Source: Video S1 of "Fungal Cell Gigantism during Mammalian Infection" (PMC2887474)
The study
The authors recover unusually large yeast cells ("giant cells", defined as over 30 µm across including the polysaccharide capsule) from the lungs of infected mice, and compare their structure, growth, DNA content and interaction with host cells with those of regular yeast (typically 4-8 µm).

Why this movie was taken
To follow giant cells placed on fresh medium. Cells from mice infected for four weeks were put on Sabouraud agar at 30°C for about 18 h, then the agar surface was watched under a light microscope. The live preview on the computer screen was recorded continuously with a camcorder, so resolution is low. There is one panel, with no fluorescent marker or stain described; the blue-green tint is not a reporter. The strain is probably wild-type H99, but this is not stated for the movie. No clock or scale bar is visible; frame interval is not stated.

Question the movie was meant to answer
What do giant cells do on fresh agar, does anything change at or around them, and how quickly?

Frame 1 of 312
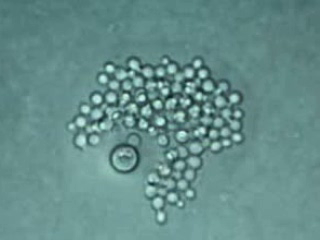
A giant *Cryptococcus* cell, formed in a mouse lung, has had about 18 h on rich agar and now sits beside a colony of roughly a hundred ordinary-sized yeasts that are probably its descendants. *Cryptococcus* yeasts multiply by budding: the mother directs membrane and wall material to one small site, a daughter swells there, a nucleus passes into it, and a septum separates the two. Giant cells are known from the parent study's field to carry extra DNA, so the question is whether such a cell can still divide, and whether it yields more giants or regular yeast.

The giant is about twice as wide as its neighbours, with a thick, sharply refracting edge, probably its heavy wall, and uneven contents that may be a large vacuole. A smooth, pale, regular-sized cell touches its rim on the side facing the colony, as a bud or newly released daughter would; one frame cannot show whether they are still joined. The colony curves around the giant across a clear gap, probably held off by a thick capsule, which is hard to see without a negative stain and has no distinct edge here. Small cells paired with larger ones suggest that the progeny are budding too. Ancestry remains an inference until a daughter is seen to emerge.

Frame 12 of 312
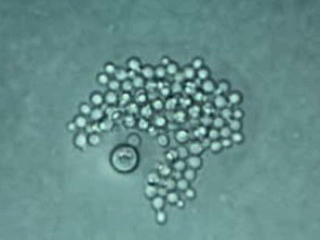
Neither the giant cell nor the colony changes measurably over this stretch. The smooth, pale cell keeps its size and its place against the giant's rim, the gap to the colony stays open, and no new bud appears on the giant or on the small yeasts. Slight differences in the pale cell's outline are no larger than the video noise.

This stillness does not mean the cells are dormant. In other work, regular *Cryptococcus* on rich medium takes roughly one and a half to three hours per division, so a stretch of continuous video can easily be too short to show a bud swell, and the frame interval here is unknown. The steady contact fits a daughter still attached at the neck, or one already separated but held in place by capsule and by surface tension on the agar. Growth of the pale cell, or its movement away from the rim, would help tell these apart.

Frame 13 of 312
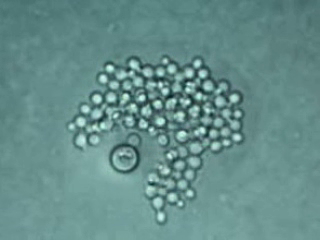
Neither the giant cell nor its presumed progeny changed visibly in this single-frame step. The pale cell keeps the same diameter and the same contact with the giant's rim. The bright, folded structure inside the giant has not shifted, and no yeast in the colony has gained a bud or moved. The slight differences in brightness and edge sharpness are no larger than the video noise.

One frame is probably too short for wall growth to show, because a bud enlarges only as fast as secretory vesicles add membrane and new wall is built and remodelled. The stillness therefore neither supports nor weakens the idea that the pale cell is the giant's daughter, and it cannot show whether the two have separated.

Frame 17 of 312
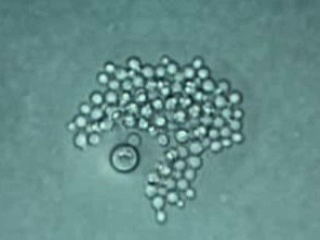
The giant cell and the yeasts around it again show no measurable growth, budding or movement over these four frames. The pale cell keeps its width and its contact with the giant's rim, and neither the giant's folded internal structure nor the neighbouring yeasts shift beyond video flicker.

Because the pale cell has not drifted, Brownian jostling is evidently not moving it. Attachment at a bud neck would hold it, but so would capsule or the thin liquid film on the agar, which probably also keeps the separate colony cells in place. Its lower contrast than most colony cells could mean thinner, younger wall or less refractile contents, but it could equally lie at a different height from the focal plane, so paleness alone does not identify it as a bud.

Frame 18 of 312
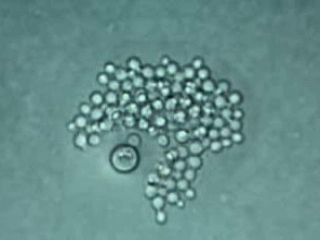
The giant cell and the surrounding yeasts do not visibly change in this one-frame step. The pale cell stays the same size and keeps its contact with the giant's rim, and no bud appears or separates. The lone yeast in the gap between the giant and the colony shows only a slight change in outline, within the video noise, so it gives no evidence of growth or drift.

The step only rules out a sudden event, such as the pale cell being released and displaced or the giant bursting. Slow bud enlargement, or a septum closing at a hidden neck, could continue without being resolved here. Whether the pale cell is the giant's daughter, and whether the two are still joined, remains open.

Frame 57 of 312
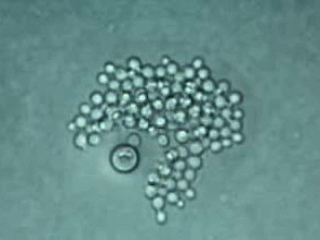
The giant cell and the surrounding yeasts stay unchanged through this longer stretch of 39 frames. No bud emerges, no daughter separates, and the pale cell keeps its diameter and its contact with the giant's rim. Its outline looks marginally different, but by no more than the flicker between neighbouring frames.

A sphere's volume rises about three times faster than its diameter in percentage terms, so at this resolution the pale cell could have gained perhaps a tenth of its volume unnoticed. Slow bud filling is therefore still possible, and without a known frame interval no growth rate can be set.

The bright, folded structure inside the giant also holds its shape and place. Loose granules in a fluid vacuole would probably jiggle, so this is more likely a large, anchored feature, such as a vacuole boundary or cytoplasm pressed against the wall, or light bent by the thick wall itself.

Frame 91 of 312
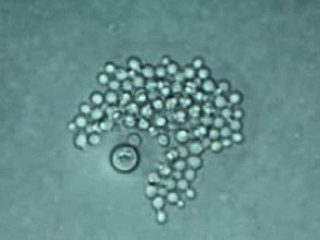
The giant cell neither produces a new bud nor visibly releases a daughter during these 34 frames, and the colony keeps its arrangement. The pale cell still touches the giant's rim. Its outline looks slightly rounder and clearer at the end, but not by enough to show growth or separation.

The one difference worth following is inside the giant, where the bright fold holds its form for most of the interval and then looks dimmer and more broken in the last frame. A vacuole or the cytoplasm pressed around it could have shifted, since yeast vacuoles can change shape while the rigid wall holds the cell's outline. However, several colony cells change in brightness at the same moment, so a refresh of the compressed video is the likelier cause. Unless the change persists, it is not evidence of activity in the giant, and the pale cell's parentage remains unproven.

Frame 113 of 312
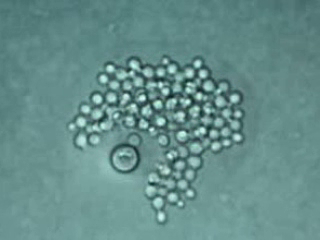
The giant cell again neither buds nor releases a daughter over these 22 frames, and the pale cell keeps its diameter and its contact with the giant's rim. The bright fold inside the giant is continuous again within a few frames and stays so. Its broken look at frame 91 did not persist, so it was most likely a video refresh rather than a vacuole or cytoplasm rearranging.

The colony offers a useful comparison. Small cells that look like buds on larger yeasts, such as the pair at the colony's far tip, do not enlarge or separate either. If those regular yeasts are still dividing, as they probably are on rich agar, then the time elapsed is short compared with one budding cycle. The giant's stillness therefore cannot be read as arrest or slower growth than its neighbours, and the pale cell's parentage remains open.

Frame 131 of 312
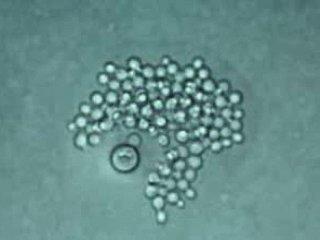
The giant cell neither buds nor releases a daughter over these 18 frames, and the pale cell keeps its diameter and its contact with the giant's rim. The fold inside the giant looks slightly more arched at the end, but it varies this much between neighbouring frames, so it gives no sign that a vacuole or the cytoplasm is moving.

The colony is just as static, including the lone yeast in the gap and the small cells resting on larger ones. If the recording runs near ordinary camcorder speed, which is not stated, this stretch lasts under a second, far too short for vesicle delivery and wall building to enlarge a bud. Slow growth could therefore continue unseen in the giant and in the regular yeasts. What the interval does exclude is an abrupt displacement of the pale cell, so its parentage and any remaining attachment are still undecided.

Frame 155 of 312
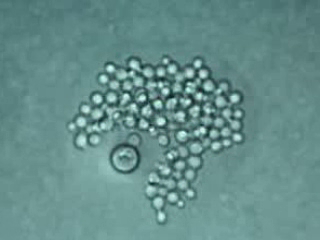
The giant cell neither buds nor releases a daughter over these 24 frames, and the pale cell keeps its diameter and its contact with the giant's rim. The giant's internal fold holds steady, then looks broken in the last frame, while a faint spot appears in the pale cell. Brightness shifts in many colony cells at the same moment, as at frame 91, so this is probably another video refresh rather than a vacuole or nucleus moving.

The steady sizes do allow a comparison. The pale cell is about half the giant's width, so it has roughly an eighth of its volume. If it is a daughter, the giant is dividing very unequally and giving off a regular-sized yeast while keeping most of its own bulk. In other work, giant cells with extra DNA do produce daughters with far less DNA, mostly haploid, aneuploid or diploid (PMC5959070), but here the parentage is still inferred from contact alone.

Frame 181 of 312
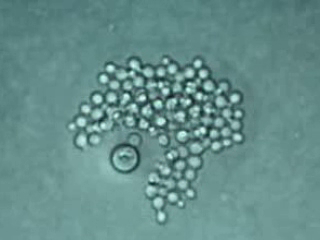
The giant cell neither buds nor releases a daughter over these 26 frames, and the pale cell stays in place against its rim. The pale cell, the giant and the colony all drift together by a very small amount, as a slight movement of the whole field would cause, and the pale cell does not shift measurably against the other two at frame 181. Its diameter is unchanged within the blur, and the faint spot at frame 155 varies in strength from frame to frame.

Measured against the colony since the start of the movie, the pale cell has edged outward from the giant by about two percent of its own width, while the giant has not moved. That is slightly more than isolated colony cells vary. If real, it would fit slow bud filling, which carries the bud's centre outward, or a slowly yielding hold between two cells; widening is not resolved, so the two cannot be separated. Parentage remains inferred.

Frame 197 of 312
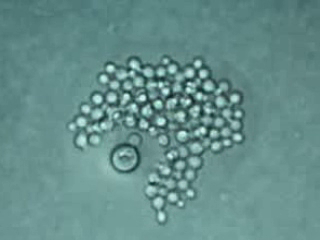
The giant cell neither buds nor releases a daughter over these 16 frames, and the pale cell keeps its diameter, its place and its contact with the giant's rim. Measured against the giant and the colony, it does not move at all in this stretch.

This steadiness shows that whatever holds the pale cell is still holding. Continuous Brownian jostling is absent, and steady wall growth would be too slow to appear in so short a time. A bud neck, sticky capsule or the liquid film on the agar would each keep it here, so rest alone does not choose among them. Outward creep without widening would favour a loosening contact, whereas creep with widening would favour a filling bud. The giant's fold and the colony cells vary only within video flicker, so parentage and attachment remain undecided.

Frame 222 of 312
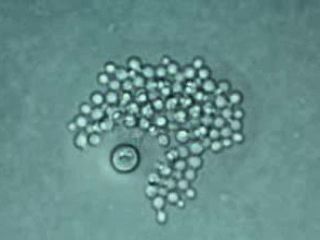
The giant cell abruptly parts from the pale cell at its rim, the first clear event in the movie. In the frames just before, the pale cell edges outward by a further one to two percent of its width. At frame 221 it is still a round cell but has visibly shifted outward, and by frame 222 its outline has gone from the rim, leaving a smear between its old site and the colony edge. The video refreshes only every third frame here, so the parting itself takes no more than about three frames.

Wall growth cannot act this quickly, so the pair was probably held under load and let go as a remaining neck or capsule contact failed. The movement is mutual. The giant shifts very slightly the opposite way, and the colony cell nearest the smear is nudged outward, while more distant cells stay put. A pull by the liquid film would explain the giant springing back, but a shove outward on the neighbour fits better with a push, perhaps from squeezed capsule between mother and daughter. That is a guess; in other work a growing *Cryptococcus* daughter pushes its way through the mother's capsule (PMC7957021). No landed cell is resolved yet, so bursting or lifting out of focus remains possible.

Release of a finished daughter fits well. Because budding itself was not seen, parentage remains inferred.

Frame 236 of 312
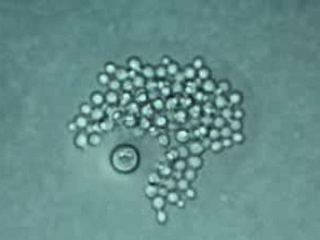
The cell released from the giant has most likely come to rest against the colony. Where frame 222 showed only a smear, a pale, rounded body now sits at the colony edge, about the size of the missing cell and roughly two-thirds of a cell width farther out than its old position. It appears by frame 224 and stays put afterwards. This makes bursting unlikely, although the body's blurred outline means its identity rests on place, size and timing.

The arrival left traces on both sides. The giant rests about one percent of its width farther back than before the release, and the adjoining colony cell has been displaced outward by about a tenth of a cell width, while the rest of the colony has not moved. Opposite shifts of this kind fit stored load being released between the pair, whether elastic capsule pushing them apart or liquid film pulling on the freed cell. Yeasts have no motility machinery, and at this scale motion stops as soon as the force does, so the cell neither travelled by its own power nor coasted.

The giant keeps its size, its intact rim and its internal fold, with no visible stump or replacement bud. It evidently survived the release, and any next bud would need far longer to grow. Parentage is still inferred.

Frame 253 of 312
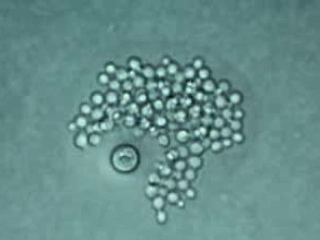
The released cell stays at rest against the colony, and the giant begins no visible new bud over these 17 frames. The pale body at the colony edge neither drifts nor rebounds toward the giant, so the jump ended in a stable position, probably held by capsule contact and the liquid film. It remains dimmer and softer-edged than its neighbours, perhaps because it sits at a slightly different height. The giant's rim is smooth where the cell had rested, and its internal fold varies only within video flicker.

The jump also suggests another reading of the clear gap around the giant, which frame 1 attributed to capsule holding the colony off. If the giant buds repeatedly and each daughter is released in this way, daughters would collect at the colony edge and leave the space beside the mother empty. Only one release has been seen, so this is a guess, and capsule could still contribute.

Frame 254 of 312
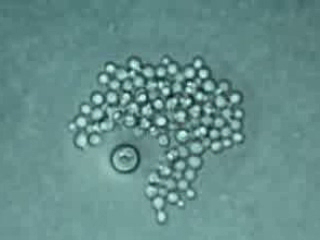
The released cell stays at rest against the colony, and the giant neither starts a visible bud nor changes its outline in this one-frame step. Brightness and edge sharpness shift across the whole colony at once, including the squarer look of the yeast at the edge of the gap, so this is probably a video refresh rather than cells changing shape.

The pale body at the colony edge keeps its place through that refresh. This makes it somewhat less likely to be a leftover smear from the jump and supports the view that a real cell landed there, although its blurred outline still cannot prove its identity. The giant's rim also remains smooth where the cell had rested. Any bud scar, the ring of wall left after a daughter separates, would be too small to resolve here, so its absence does not count against budding.

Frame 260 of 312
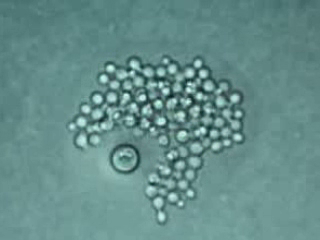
Neither the giant cell nor the released cell visibly changes over these six frames: the giant starts no bud, and the pale body stays where it landed against the colony. From frame 257 the giant's interior and several distant colony cells change tint together and the giant's fold looks more continuous, but no outline moves, so this is probably a video refresh rather than a change in cell contents.

The contrast between this rest and the earlier jump fits a slow process ending in a sudden failure. In budding yeasts such as *Saccharomyces*, enzymes gradually digest the septum between mother and daughter until the last wall material gives way. Something similar may have happened here out of sight, with the liquid film then supplying the pull. No septum is resolved, so a capsule contact letting go remains possible, and parentage is still inferred.

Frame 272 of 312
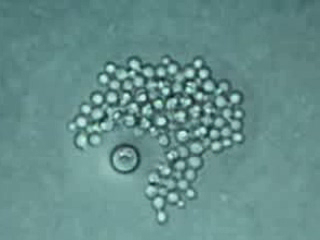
The giant cell shows no new bud over these 12 frames, and the released cell stays at rest against the colony. The pale body keeps its place through another whole-colony shift in brightness and sharpness at frame 272, which further weakens the idea that it is a leftover smear. The giant's fold looks more contrasted only at that refresh, and the lone yeast in the gap changes by no more than a few percent of its width, so neither shows clear growth or internal movement.

The colony cell nudged outward during the release has neither sprung back nor moved clearly farther. Its lasting displacement suggests that the newcomer took up room at the colony edge and that capsule and liquid film now hold both in the new packing. If the giant is still cycling, its next steps would be DNA replication and choosing a bud site, neither of which is visible here, so a bare rim this soon after release does not mean that budding has ended.

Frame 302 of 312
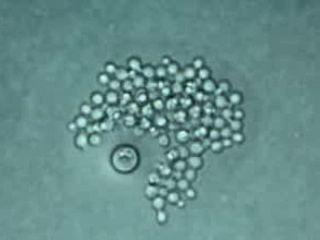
Neither the giant cell nor the released cell does anything visible over these 30 frames. The giant starts no bud, and the pale body stays at the colony edge. Its outline and the giant's fold vary only with image sharpness. The landing site has now been stable for nearly 80 frames, which fits capsule and liquid film holding the cell firmly.

The colony's size puts the single release in perspective. If the giant founded it, reaching about a hundred cells in 18 h takes six to seven doublings, or roughly 2.7 h each, close to known rates for regular *Cryptococcus*. A giant budding alone at that pace would have made only six or seven daughters, so most of the colony would have to come from daughters budding in turn. This tempers the frame 253 guess: repeated release could help keep the space beside the mother clear, but probably did not build the colony by itself.

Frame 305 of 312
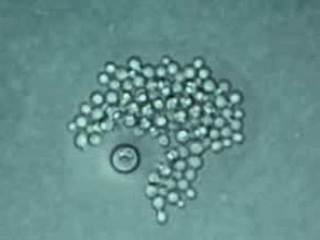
Neither the giant cell nor the released cell changes over these three frames. The giant starts no bud, the pale body stays against the colony edge, and the slight differences in colony brightness are within video flicker.

The giant's continued steadiness does say something about how the cell came away. A yeast is under high internal turgor, so a neck torn open while the two cytoplasms were still connected would probably leak, and the giant would shrink, lose contrast or spill contents. Instead, more than 80 frames after the release, it keeps its full width, its sharply refracting rim and its internal fold. That fits a daughter already sealed off by a completed septum, with only wall material or capsule left to give way. It fits equally well a cell that was merely stuck to the surface, so parentage remains inferred.

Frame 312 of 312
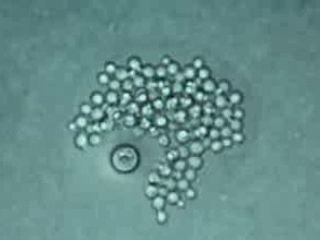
The giant cell ends the movie intact and without a visible new bud, and the released cell still rests against the colony edge. The pale body's outline softens slightly over these seven frames, but it stays in place, and brightness changes in the nearby colony are within video flicker.

Over the whole recording, the giant shows one event: a regular-sized cell sat at its rim for about 220 frames, creeping outward by only a few percent of its width, then left within about three frames and came to rest by the colony. The giant still sits slightly back from its earlier place, and the colony cell beside the landing site is still displaced outward. That contrast fits a finished daughter whose last wall or capsule link gave way, freeing a load stored in squeezed capsule, the liquid film or both. Slow bud growth was never resolved, so the movie shows release rather than the full division. If the cell was a daughter, a giant formed in the lung can still yield regular-sized yeast on rich agar. Watching a bud emerge from the same giant would settle parentage, and DNA staining would show how much genome each daughter receives.

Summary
A giant *Cryptococcus* cell from a mouse lung, after about 18 h on rich agar, sits beside a colony of regular-sized yeasts that are probably its descendants. Yeasts of this kind bud: the mother builds a daughter at one site over an hour or more, closes a septum, then the last wall link gives way.

The movie shows only what looks like that final step. From frame 1 to 220, a regular-sized cell rests against the giant's rim, without resolvable widening, and creeps outward by only a few percent of its width. At frame 221 it shifts outward, by 222 it has left the rim, and by 224 a pale body of similar size lies at the colony edge, about two-thirds of a cell width farther out, where it stays to frame 312. Such a sudden jump fits failure of a wall or capsule link under load. The giant shifts back by about one percent of its width, stays intact and starts no visible bud.

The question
The movie answers this partly. The giant parts abruptly from a regular-sized cell: contact is clear in frames 1, 57, 181 and 220, lost by 222, and absent in 254 and 312. The jump takes about three frames, a fraction of a second if recording ran near ordinary camcorder speed, which is not stated. Nothing else clearly grows or divides.

The likeliest reading is that giants remain alive on fresh agar and release regular-sized daughters. Three companion recordings from the same study, captioned as giant cells budding, also show a small cell leaving a giant's rim and coming to rest among the surrounding yeasts, in one of them within about two frames and in another over tens of frames. This repetition makes a neighbour that was merely stuck less likely. Bud emergence was not seen here, so parentage is still inferred and the rate of division cannot be measured.

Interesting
1. The release moves three cells at once. The freed cell goes outward, the giant shifts slightly back, and the colony cell beside the landing site is displaced outward by about a tenth of a cell width, while distant cells stay put. Opposite shifts suggest stored load, perhaps squeezed capsule pushing mother and daughter apart; liquid film alone would explain the giant's shift but less easily the outward shove. Confidence is good that the neighbour moved, moderate for the giant, whose shift is well below one pixel, and low on the cause. No clear recoil was found in one companion recording. High-speed, high-resolution tracking would test it.

2. The clear space around the giant stays open, and the released cell stops at its outer edge. In a companion recording an unstained giant is ringed by a sharp-edged halo with yeasts lined up along it, and other giants have similar clear zones, so a thick capsule is the likeliest cause here too. No such edge is distinct in this movie, and liquid film or repeated release could contribute. India ink could show capsule on matched cells, and acapsular mutants, if they form giants, would test its role.

3. The released cell is about half the giant's width, so it has roughly an eighth of its volume, and the giant keeps its size and rim. If it is a daughter, division is very unequal and the septum was probably sealed beforehand. In other work, highly polyploid giants give haploid, aneuploid or diploid daughters (PMC5959070). Confidence is good on size and moderate on parentage. Time-lapse from single giants, with wall and DNA stains, would test lineage, septum closure and how much genome the daughter receives.

